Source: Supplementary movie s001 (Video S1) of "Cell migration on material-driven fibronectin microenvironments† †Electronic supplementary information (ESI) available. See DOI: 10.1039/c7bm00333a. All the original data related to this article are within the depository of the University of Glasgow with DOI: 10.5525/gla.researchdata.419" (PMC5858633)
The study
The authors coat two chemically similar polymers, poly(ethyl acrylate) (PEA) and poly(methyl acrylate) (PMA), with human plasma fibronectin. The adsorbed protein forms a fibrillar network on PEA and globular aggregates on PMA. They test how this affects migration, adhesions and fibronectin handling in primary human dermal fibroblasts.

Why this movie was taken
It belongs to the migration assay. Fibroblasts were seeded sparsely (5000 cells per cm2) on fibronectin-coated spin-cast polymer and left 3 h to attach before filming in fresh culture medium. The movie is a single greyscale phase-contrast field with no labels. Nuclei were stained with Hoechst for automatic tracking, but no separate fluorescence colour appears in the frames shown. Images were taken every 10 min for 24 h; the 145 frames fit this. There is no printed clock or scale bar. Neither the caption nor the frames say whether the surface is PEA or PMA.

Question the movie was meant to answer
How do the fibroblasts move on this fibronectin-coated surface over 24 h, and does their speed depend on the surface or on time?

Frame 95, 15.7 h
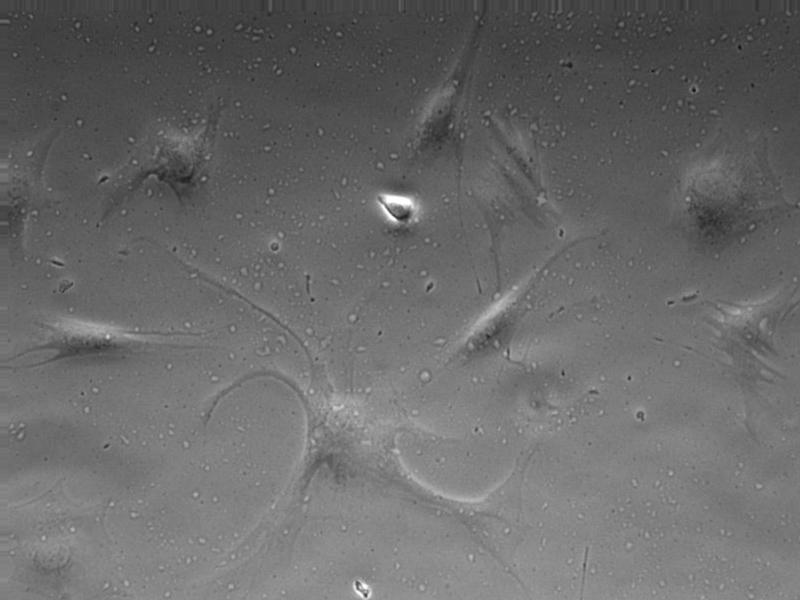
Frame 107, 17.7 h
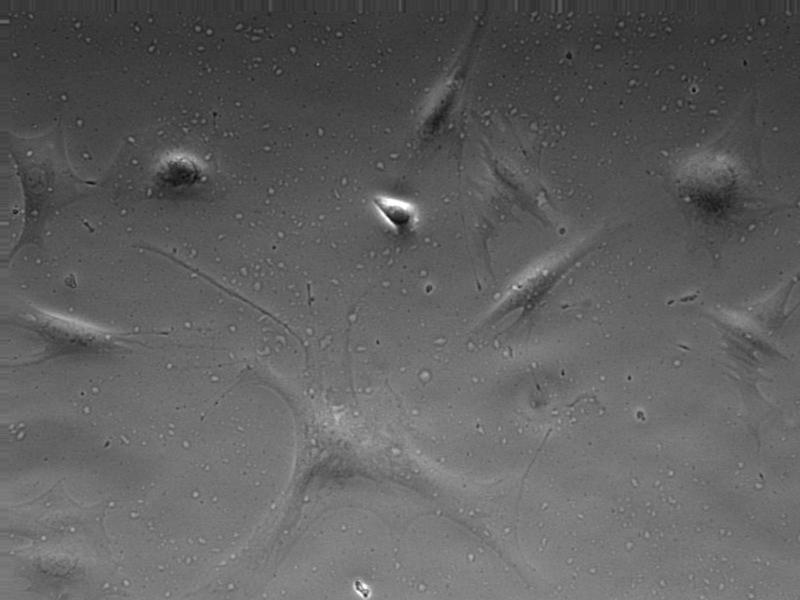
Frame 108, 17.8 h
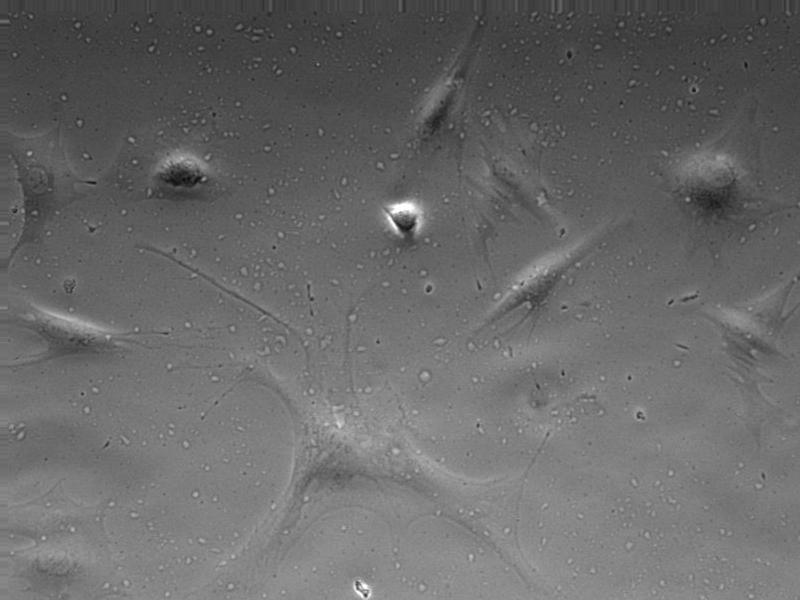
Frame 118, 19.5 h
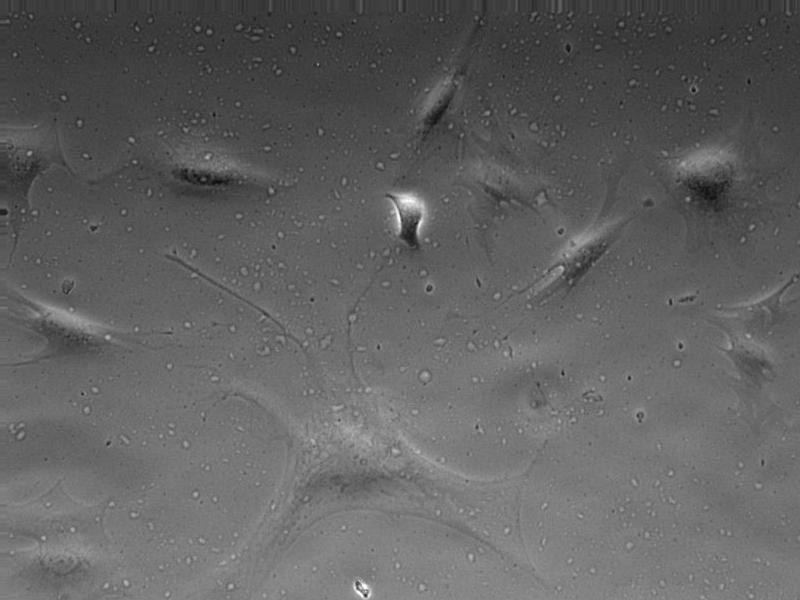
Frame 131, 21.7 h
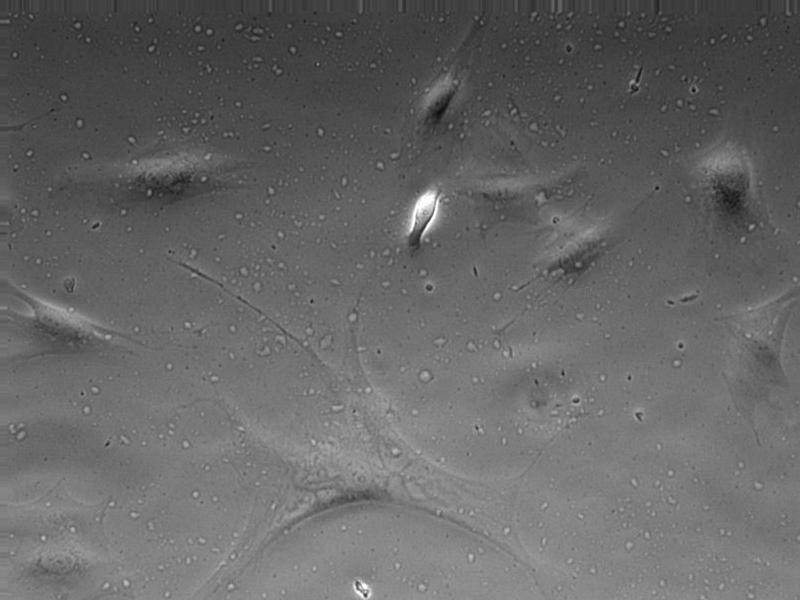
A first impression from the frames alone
The cell re-places its foot on almost the same point in successive attachment cycles. Seen: the lower tapered tip at 13.7, 15.0, 18.5, 19.2, 20.5, 21.8, 22.2 and 23.3 h ends within less than half a rounded cell's width of one point. In between, the foot disappears (15.7 h compact, 16.3 h round), so it is apparently lost and rebuilt. Upper anchors are placed more variably. Inference: the cell may have remodelled or deposited fibronectin there, left an integrin-rich footprint, or met a pre-existing adhesive patch. In a study of fibronectin handling, a cell reusing its own footprint would be a form of local adhesion memory.

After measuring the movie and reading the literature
Weakly attached cell returns to one foothold
In one poorly spread skin fibroblast, a foot that had let go was put back by direct reach close to one fixed spot five times in a day, more exactly than its wandering body predicts, but the movie cannot show whether the cell made that spot sticky or it was sticky already.

What is missing comes first: nothing here labels fibronectin or integrin, the behaviour is in one cell, and the second movie has no comparable cell. So the cause is untested.

This fibroblast never spreads properly. For 24 h it rounds up, puts out pointed feet, loses them and starts again. The first reader noticed its lower foot landing on one point. It does, with limits. Ten extensions reach the site. In five of them the foot had been fully withdrawn and then reached out again; one follows a partial retraction, three start from a round body already on the site, and one is the first contact. In the five strict returns, the tip scatters by 4.9 px RMS, about a sixth of a rounded cell. The body scatters by 8.4 px, and shuffling foot vectors between cycles gives 11.5 px (exact p=0.017). Within the reader's window there are four, and p=0.042 is the smallest four can give. Including the inherited feet makes the test stronger (p=0.0014), and an automatic tip finder agrees (p=0.012). Drift is negligible.

Several results cut the claim down. The second return missed the first by 15 px; the point settles only later. Of 89 tapered lower tips, 40 stop short, some at a nearer foothold near (396,230). The upper-left corner is re-used as well: 43 of 73 tips lie within 7.5 px of one place. Without selection, the upper tips scatter less than the lower, opposite to the reader's claim. After the last loss there is no return before the end.

Why this point? The first contact was already there. Just before it, a small dark cell fragment came up the same line and reached the cell, and the first foot ran back down its path. A surface speck is about 4 px away, but chance explains that. No tether is visible in the gaps, though a fine retraction fibre would be missed. A pre-existing patch, fragment residue, the cell's own residue and an unseen fibre all survive.

Figure 2a identifies the field as fibrillar fibronectin (PEA) and shows the cell without comment. Figures 3-5 and the supplement text do not describe it. The nearest known work, cells revisiting their own footprints (PMC8257581), already covers the principle; rounded cells re-occupying footprints along retraction fibres is known too (PMC7614879). What is left is one cell and one foothold. In my searches I found no report of that, which is not proof of absence.

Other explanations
Shares of all explanations: (a) 5%, (b) 20%, (c) 40%, (d) 20%, (e) 13%, (f) 2%.

(a) Constant foot length on a confined body: tip scatter should match the shuffle. It does not: 4.9 against 11.5 px, p=0.017 (5 strict returns); p=0.0014 with inherited feet included. The centroid includes the foot and n is small, so not excluded absolutely.

(b) The foot was never fully lost: a fine retraction fibre stays anchored and the cell re-spreads along it. For: rounded cells find old footprints this way. Against: no line in the gaps at 94-95, 103-107, 126-129, 143-145 (minimum -4 to -4.5, mean -1 to -2), although a thin process at frames 9-11 shows at -11 to -16. A thinner fibre would be missed.

(c) Pre-existing sticky patch or fragment-laid track, no memory. For: first contact already there. Against: no distinctive mark at the site.

(d) Fibronectin or other residue laid or remodelled by this cell. No label. Fig. 5 and text report no significant change in reorganisation over time on fibrillar FN, this field's surface, though endogenous FN rises (Fig. 4).

(e) Geometry set by neighbours: the cell touches upper fibroblasts at frames 29-37. Could set the axis; few-pixel precision would be surprising.

(f) Drift, splice or annotation bias: drift <0.2 px in the window; automatic tips agree.

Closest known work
Nearest: PMC8257581 (opened), d'Alessandro 2021. Same: single cells revisit places because of long-lived footprints, with deposited fibronectin and laminin. Differs: MDCK, Caco2 and RPE1 whole-cell trajectories, with a conditioned-substrate test that is absent here. Left as new: only the scale, one foot re-placed within a few pixels by one interphase fibroblast.

PMC7614879 (opened), Ganguli 2023. Same: rounded cells re-occupy the old footprint along retraction fibres, called a 'memory'. Differs: mitotic, one cycle.

PMC10165398 (opened), rounding during detachment. Same: interphase cells losing adhesion round and leave retraction fibres; their adhesions slip. Differs: enzyme-induced, no repeated return.

PMC10431708 (opened), fibroblast membrane tracks as spatial memory. Same: material left on the substrate guides later adhesion. Differs: the reader is a cancer cell.

PMC4167701 (opened): lamellipodial cycles over seconds at persisting adhesions; not the same event.

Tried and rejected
Constant-foot-length null, wide and strict (rejected). Stage drift. Speck as cue: as near as 18-25% of random points. Visible tether in the gaps: none, thinner one could be missed. Change of speck contrast as a sign of deposition: none. Lower foot more exact than upper: depends on selection. Comparable cell in s002: none seen. First automatic segmentation failed; the second runs about 5 px into the shadow under the cell, so was a check only, and its upper tip was not used.

